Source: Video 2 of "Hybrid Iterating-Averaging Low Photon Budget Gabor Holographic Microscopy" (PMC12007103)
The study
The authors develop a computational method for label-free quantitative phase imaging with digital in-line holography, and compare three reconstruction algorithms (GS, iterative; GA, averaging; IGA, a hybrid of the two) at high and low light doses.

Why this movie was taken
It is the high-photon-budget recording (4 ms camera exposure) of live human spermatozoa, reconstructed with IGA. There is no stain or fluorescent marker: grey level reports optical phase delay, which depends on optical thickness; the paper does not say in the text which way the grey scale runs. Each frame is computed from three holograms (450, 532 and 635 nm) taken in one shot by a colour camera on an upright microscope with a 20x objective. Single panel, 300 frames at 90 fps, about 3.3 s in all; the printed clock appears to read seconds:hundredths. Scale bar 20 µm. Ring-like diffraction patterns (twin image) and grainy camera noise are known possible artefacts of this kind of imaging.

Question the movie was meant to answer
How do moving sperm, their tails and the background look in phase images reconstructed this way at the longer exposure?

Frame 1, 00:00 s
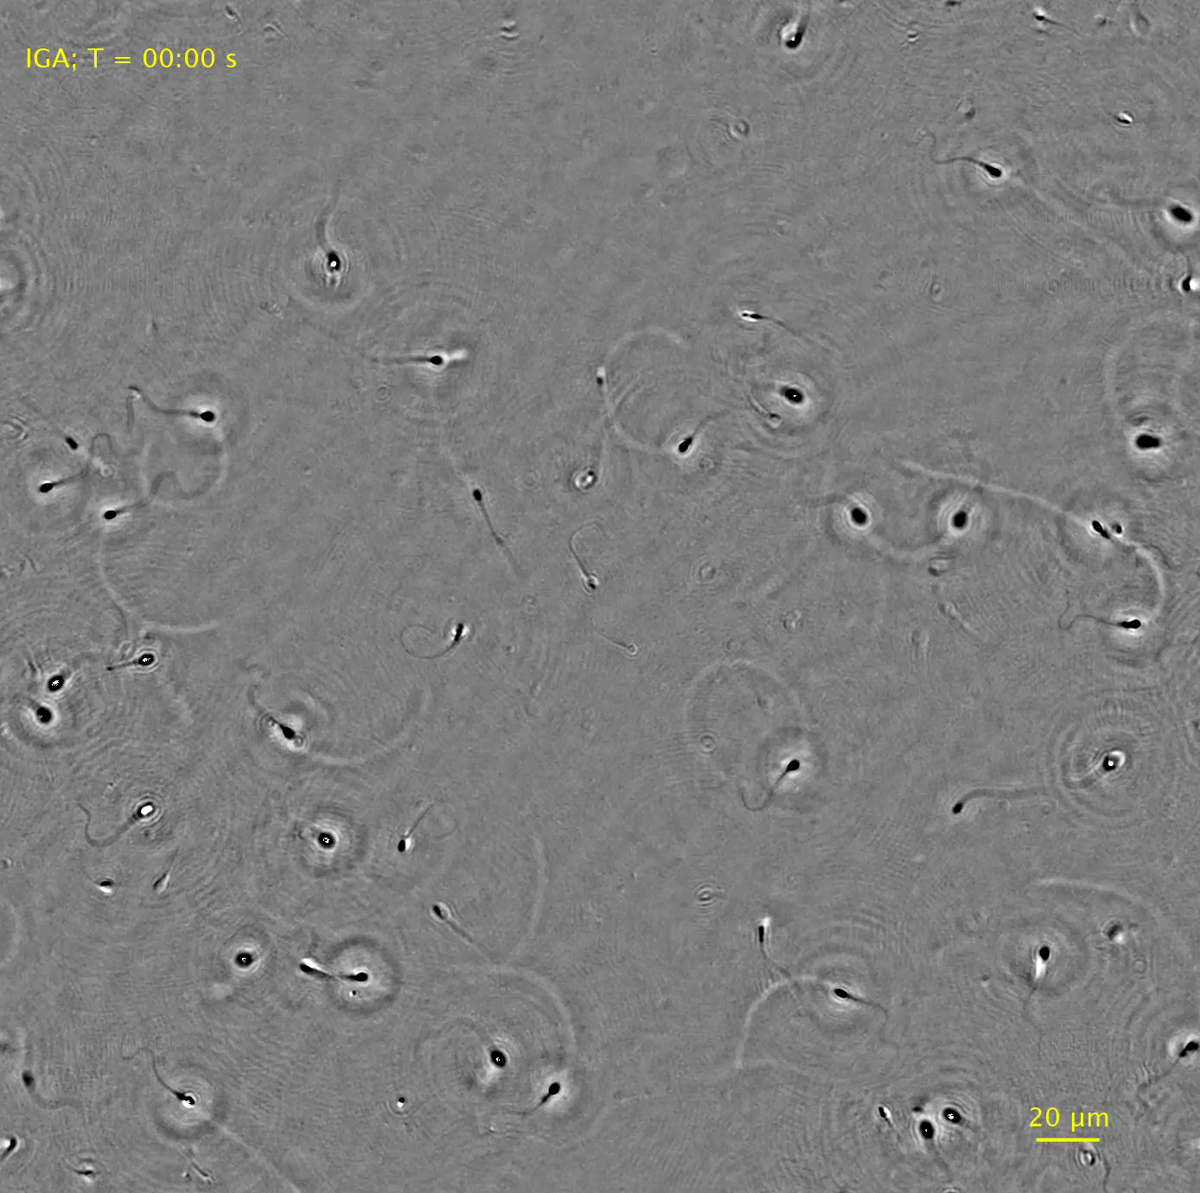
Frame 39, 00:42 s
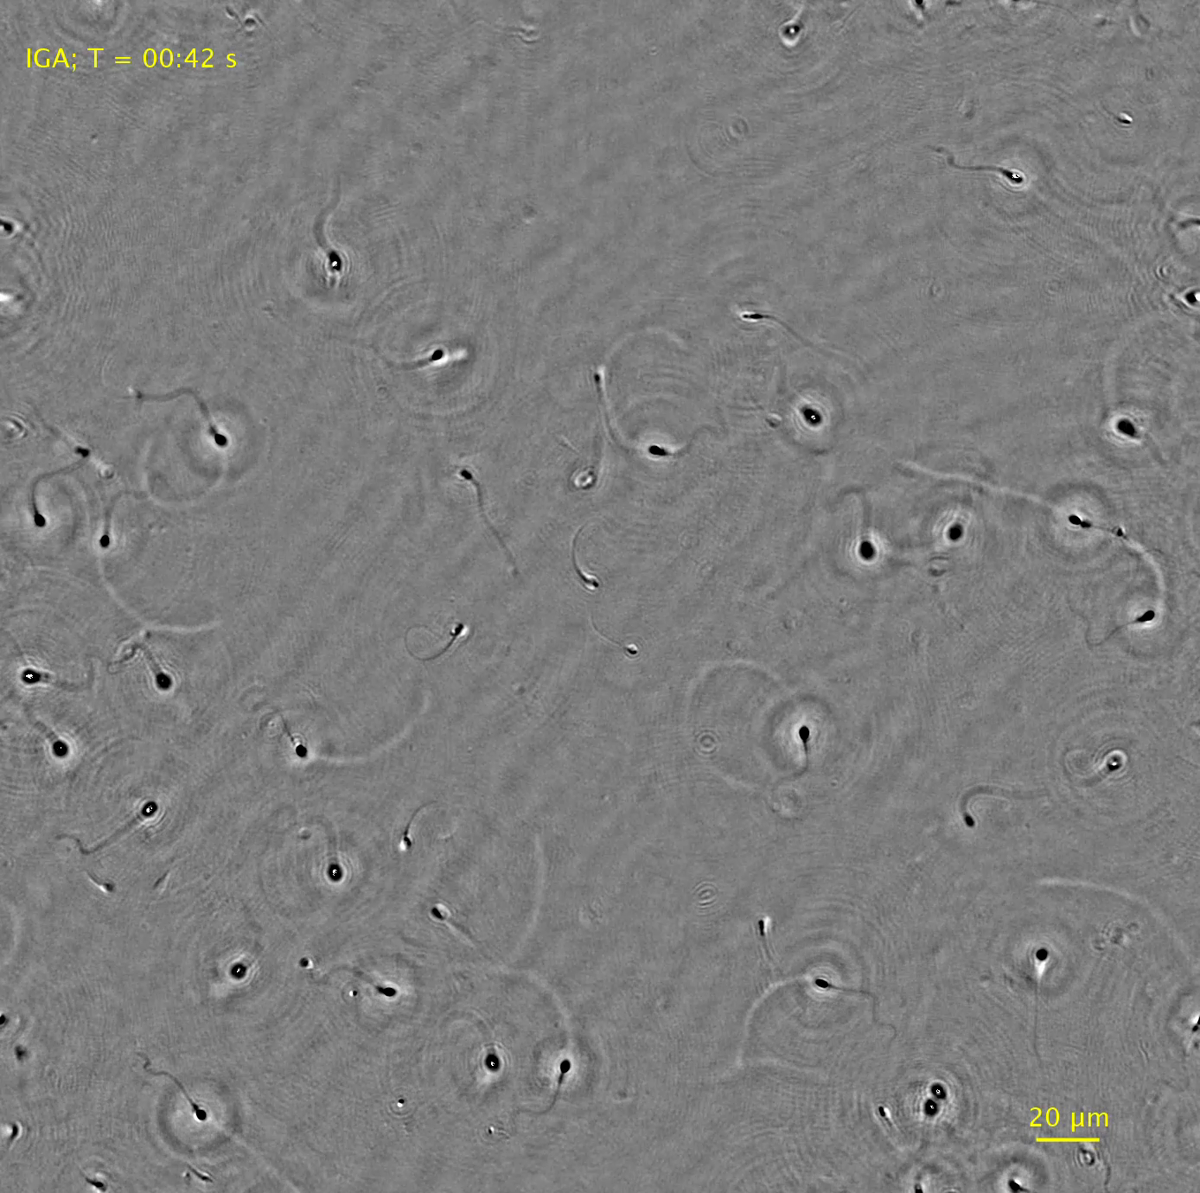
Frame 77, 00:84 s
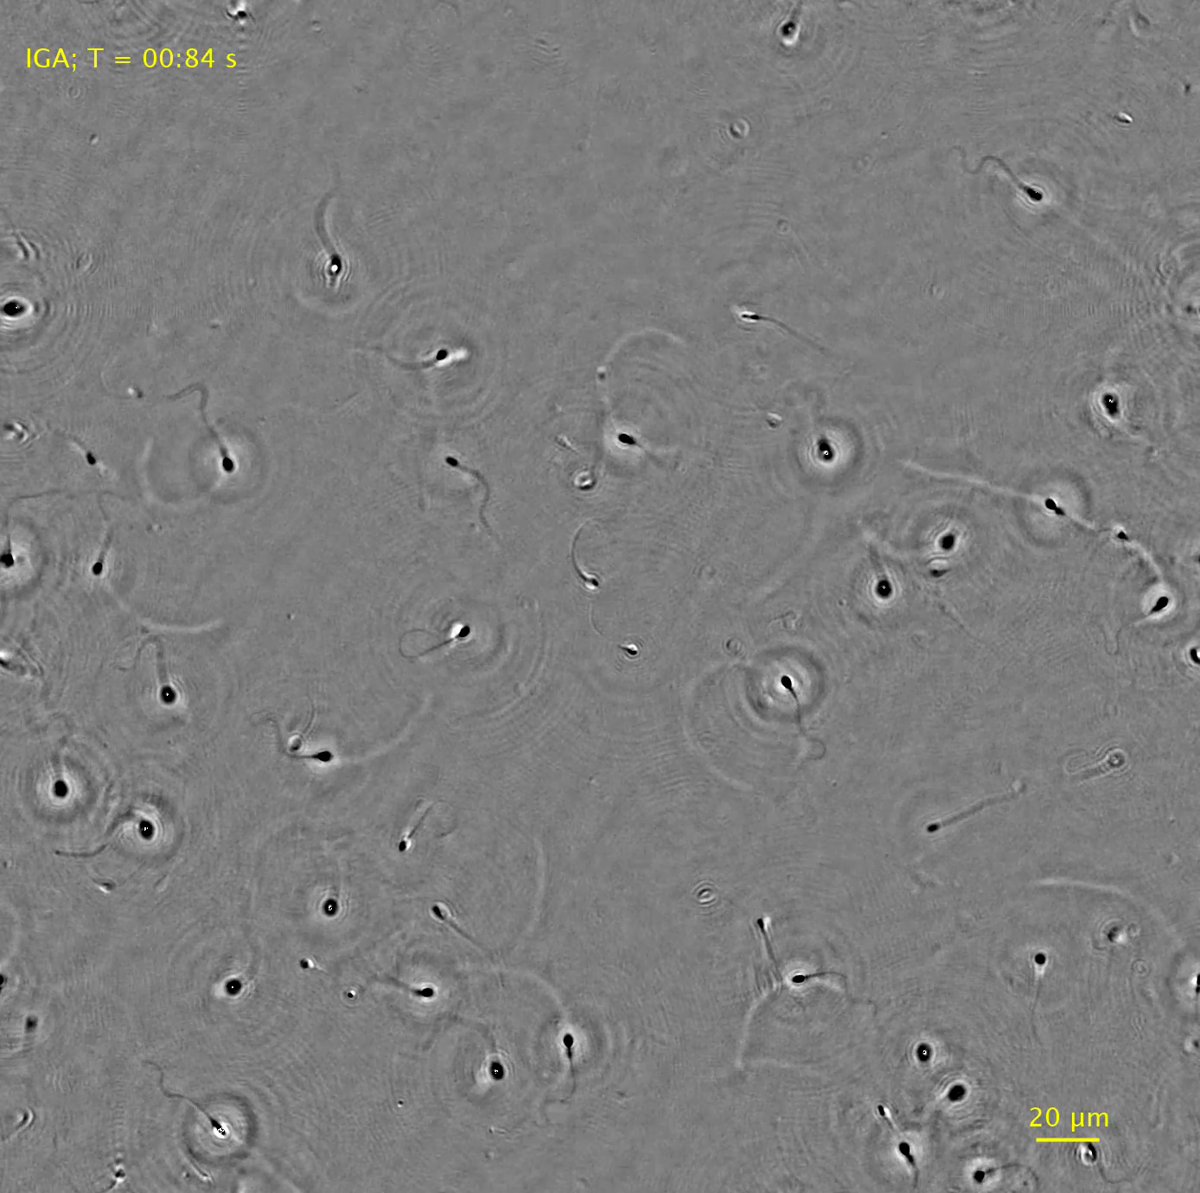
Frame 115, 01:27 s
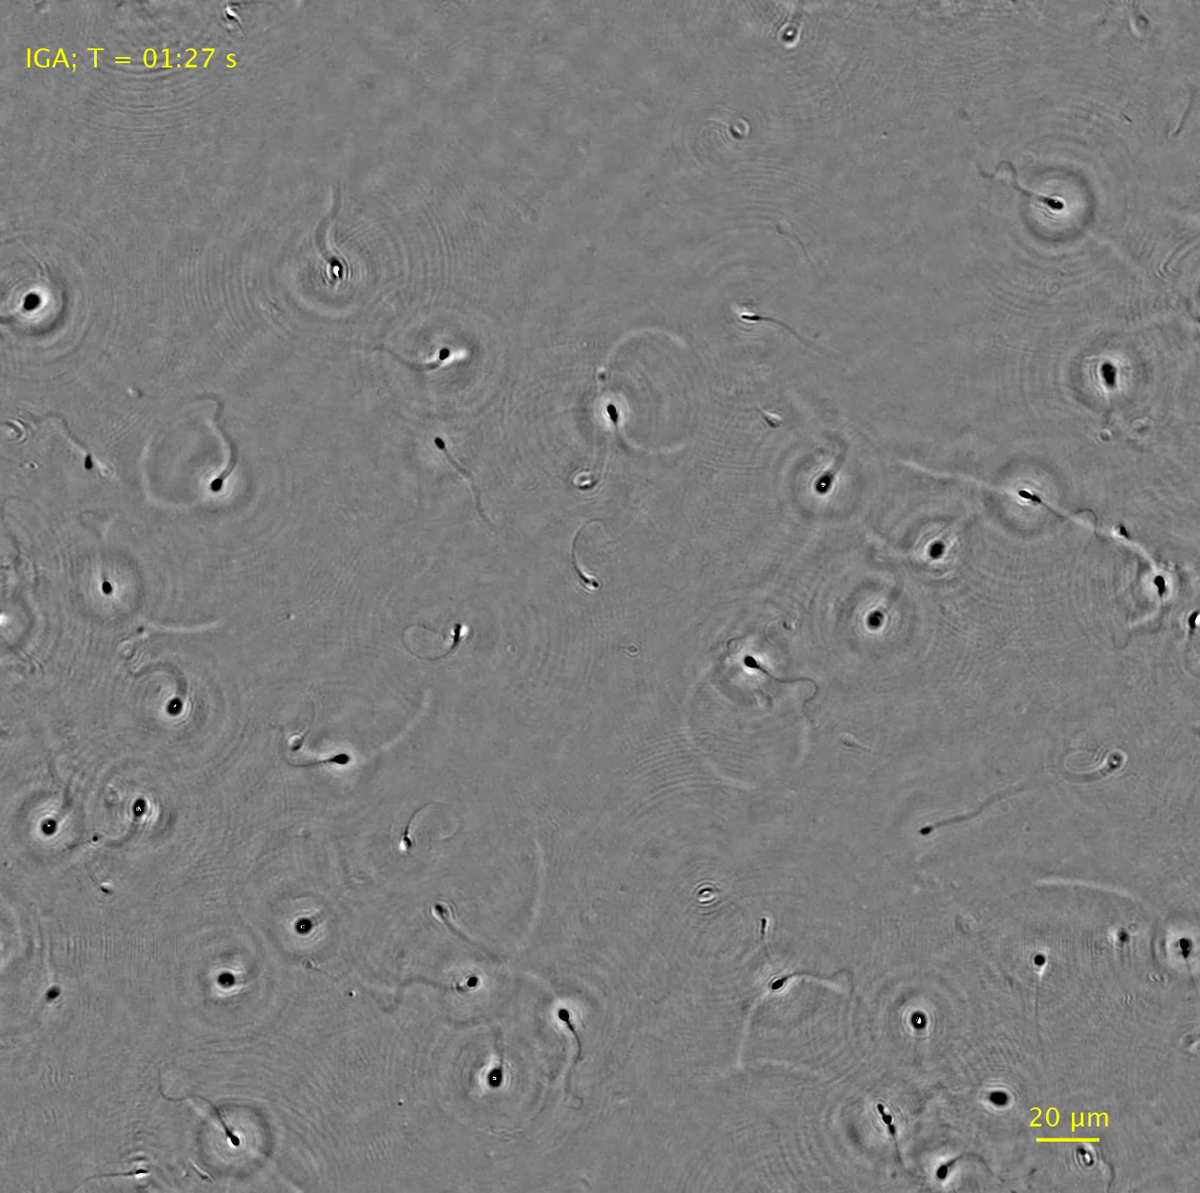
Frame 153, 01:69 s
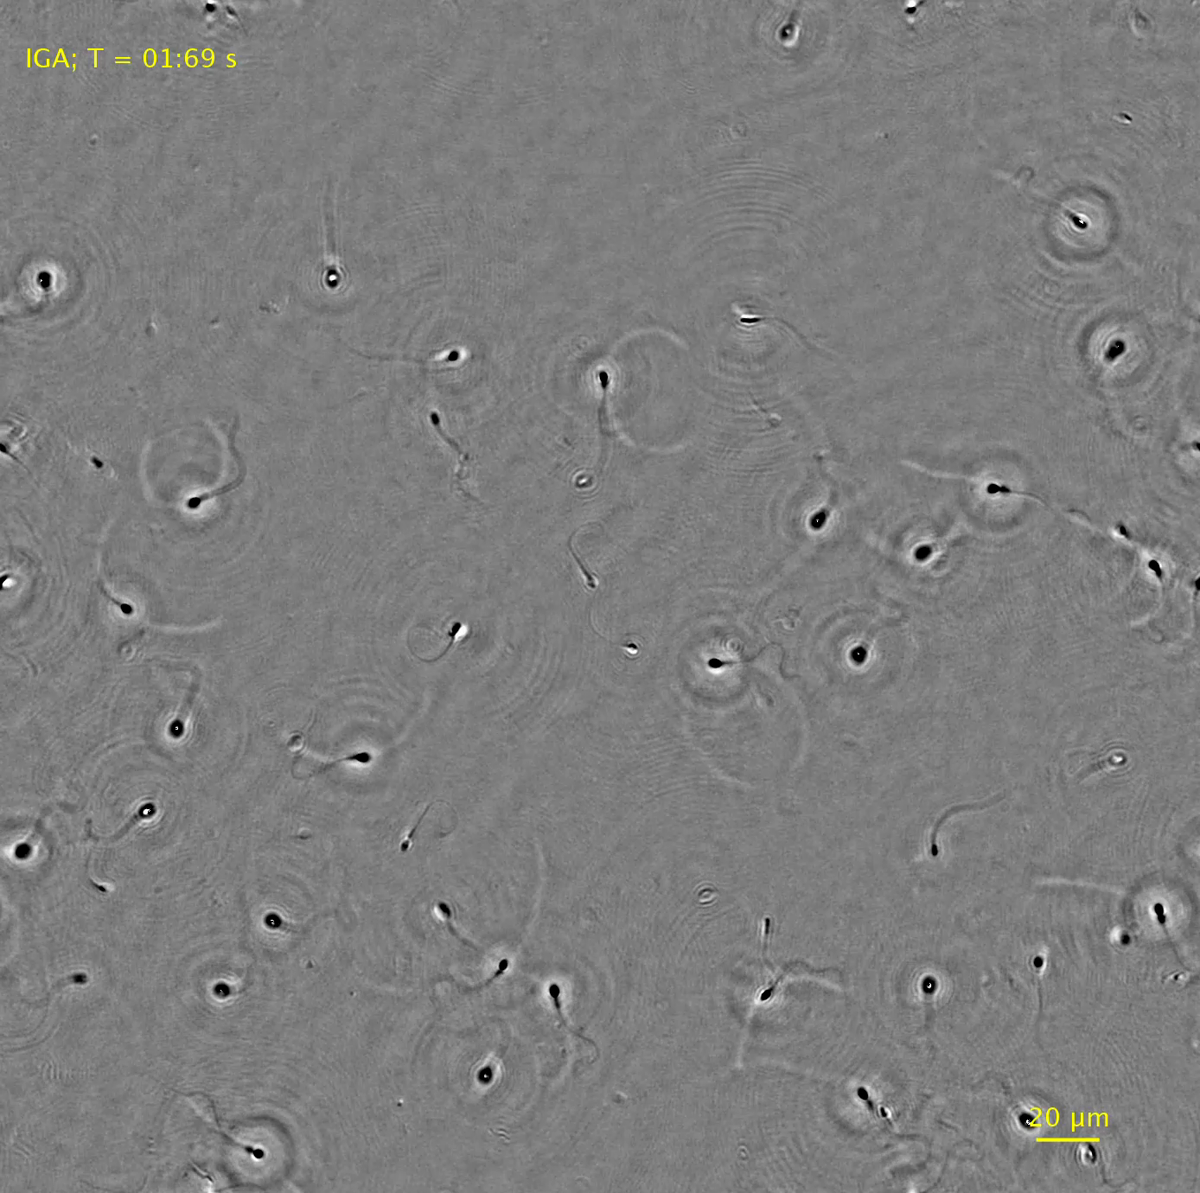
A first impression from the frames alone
Circling sense seems to sort with apparent depth: broad-headed swimmers turn clockwise, most compact-headed ones anticlockwise. Seen: by my tally all eight broad-headed turners go clockwise and nine of twelve compact-headed turners go anticlockwise, and each cell keeps its sense through the recording. Inference: two populations may swim at opposite chamber walls, where one intrinsic chirality seen by one camera appears as opposite rotations. The three compact clockwise cells then need another cause, such as beat asymmetry or which head face is up. Head breadth is only a proxy for depth.

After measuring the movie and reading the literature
Sperm at two depths circle in opposite senses
In this holographic film of human sperm, all 8 out-of-focus circling cells turn clockwise and 9 of 12 in-focus ones turn anticlockwise, which fits, but does not prove, sperm of one prevailing handedness swimming along the two opposite faces of the chamber.

Human sperm close to glass often swim in circles. Here the circles go both ways. The first reader proposed that sense sorts with head breadth, and that breadth stands for depth. I tested these separately. Two tests the wall explanation needs could not be run: absolute cell and wall heights, and image mirroring.

The tally holds. Automated measurement gives two separate groups among 20 turners: 8 of 8 broad-headed cells go clockwise, 9 of 12 compact cells anticlockwise (Fisher p=0.0014). Jittery tracks were removed by hand; one of them, track 12, may be a counter-example.

Breadth reflects distance from focus. Propagating the phase images brought tails into view behind broad heads at 6-10 um in 6 of 7 scored cells, whereas 10 of 12 compact cells had their sharpest tails at 0-2 um. One part-track of a broad cell peaked at zero. The twin-image ring is smaller for broad cells (11.18 against 11.47 um, p=0.003), but ring size also depends on head thickness, and the change is smaller than my simulation predicts for such a blur. The sign and size of the height step are therefore uncertain.

The 0.3 ms recording is a different field. It shows the same head groups and ring shift. Turning repeats in direction: broad 6 clockwise to 2, compact 13 anticlockwise to 6, but p=0.087, with cells paired by hand across a time jump. The perfect split of broad cells did not repeat.

The best explanation is two layers of swimmers on opposite chamber faces sharing a prevailing handedness (0.7). Different focus is seen; walls, which layer is nearer the objective, and the cause of the handedness are inferred. The paper gives no chamber depth. If the inference holds, 36 of 47 turners (77%) circle clockwise as seen through their own wall. This has the same sign as the 56-75% clockwise preference of human sperm seen from below one surface (PMC4667638). What is left as new is the two-layer view in unprocessed semen.

The 11 exceptions remain unexplained. Clockwise compact cells showed no sign of lying at another depth. Rolling can reverse circling in bull sperm (PMC8387022), but it was not tested here.

The source passages and Figure 6 do not mention circling or height. The finding is sound for the main movie, suggestive beyond it, and mostly expected from known behaviour and geometry. Raw holograms of more fields, in a chamber of known depth, would settle it.

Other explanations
1. Broad = face-on flat head, compact = edge-on, same depth, with posture setting the sense. For: a wider, thinner simulated head gives a smaller ring at the same height, and the ring change seen is too small for a simple nearer-shift. Against: broad tails appear only after refocusing in 6 of 7 scored cells, compact tails are sharp at zero in 10 of 12. About 0.12.
2. Two kinds of sperm (large-headed and normal) of opposite handedness. Against: one simulated head gives both widths by defocus alone; minor axes over 4 um are large for a human head. About 0.03.
3. Chance, or choice of tracks. For: hand exclusions (track 12) and a weak replicate (p=0.087). Against: p=0.0014 with automated head width. About 0.07.
4. Two depth layers, but sense set by something other than wall-referenced handedness (for example mid-depth swimmers, or sorting by beat). Not excluded without absolute heights. About 0.07.
5. Reconstruction artefact. It cannot reverse some cells and not others in one frame. About 0.01.
For the exceptions (beat asymmetry, face towards the wall, cells of other handedness) nothing here decides. Depth misassignment is unlikely: CW and CCW compact cells in the second recording have similar rings (11.45 vs 11.34 um, p=0.12), a null result from 7 and 18 tracks.

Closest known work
NEAREST: PMC4667638 (opened; Nosrati et al. 2015, human and bull sperm by TIRF within 1 um of a surface). Same: human sperm at a surface prefer clockwise circling seen from below, 56-75% depending on viscosity, ascribed to flagellar wave handedness and bend asymmetry; our 36/47 has the same sign if the layers are assigned as inferred and the image is not mirrored. Different: one surface, viscous media of 20 mPa.s or more, slither mode, which they did not see in raw human semen. What is left as new: two depth layers seen at once in unprocessed semen, with opposite apparent senses.
PMC8387022 (opened by keyword; bovine): infrequent rolling switches circling from CW to CCW or back; a possible route to exceptions, not tested here.
PMC10729817 (opened by keyword; human): head rotation direction conserved in 409 free swimmers at least 8 um from the chamber bottom; supports shared handedness, no two-wall comparison.
PMC4354980 and PMC8249298 (abstracts only): asymmetric beats give circular paths.
PMC3630328 (chiral ribbons, human sperm) could not be opened; PMC3479566 was seen only as a reference. The mirror rule for two walls is simple geometry (established knowledge).

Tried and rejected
- Whole-head sharpness against refocus distance: uninformative; heads are clipped at +/-0.25 rad and the score peaks at zero for most broad cells too. Replaced by tail contrast.
- Ring radius as a stand-alone signed height: confounded by head thickness, and its size does not match the simulated nearer-shift.
- Depth misassignment as cause of the clockwise compact cells: not supported.
- Tail refocusing in the 0.3 ms movie: compact mostly 0-2 um (exceptions at 18-30 um in noisy or crowded cells), broad scattered 2-30 um (p=0.003); direction only. Anticlockwise broad tracks 35/36 peaked at 2 and 8 um, so they may lie elsewhere in depth, but this is within the noise.
- Compact LPB track 20 has a ring (10.90 um) like the broad group, against a clean ring split.
- First tracking of the 0.3 ms movie across its jump at frame 119/120 was discarded and redone in two segments.
- A possible sense switch between LPB tracks 8 and 3 across that jump was not resolved; they were counted as two cells.

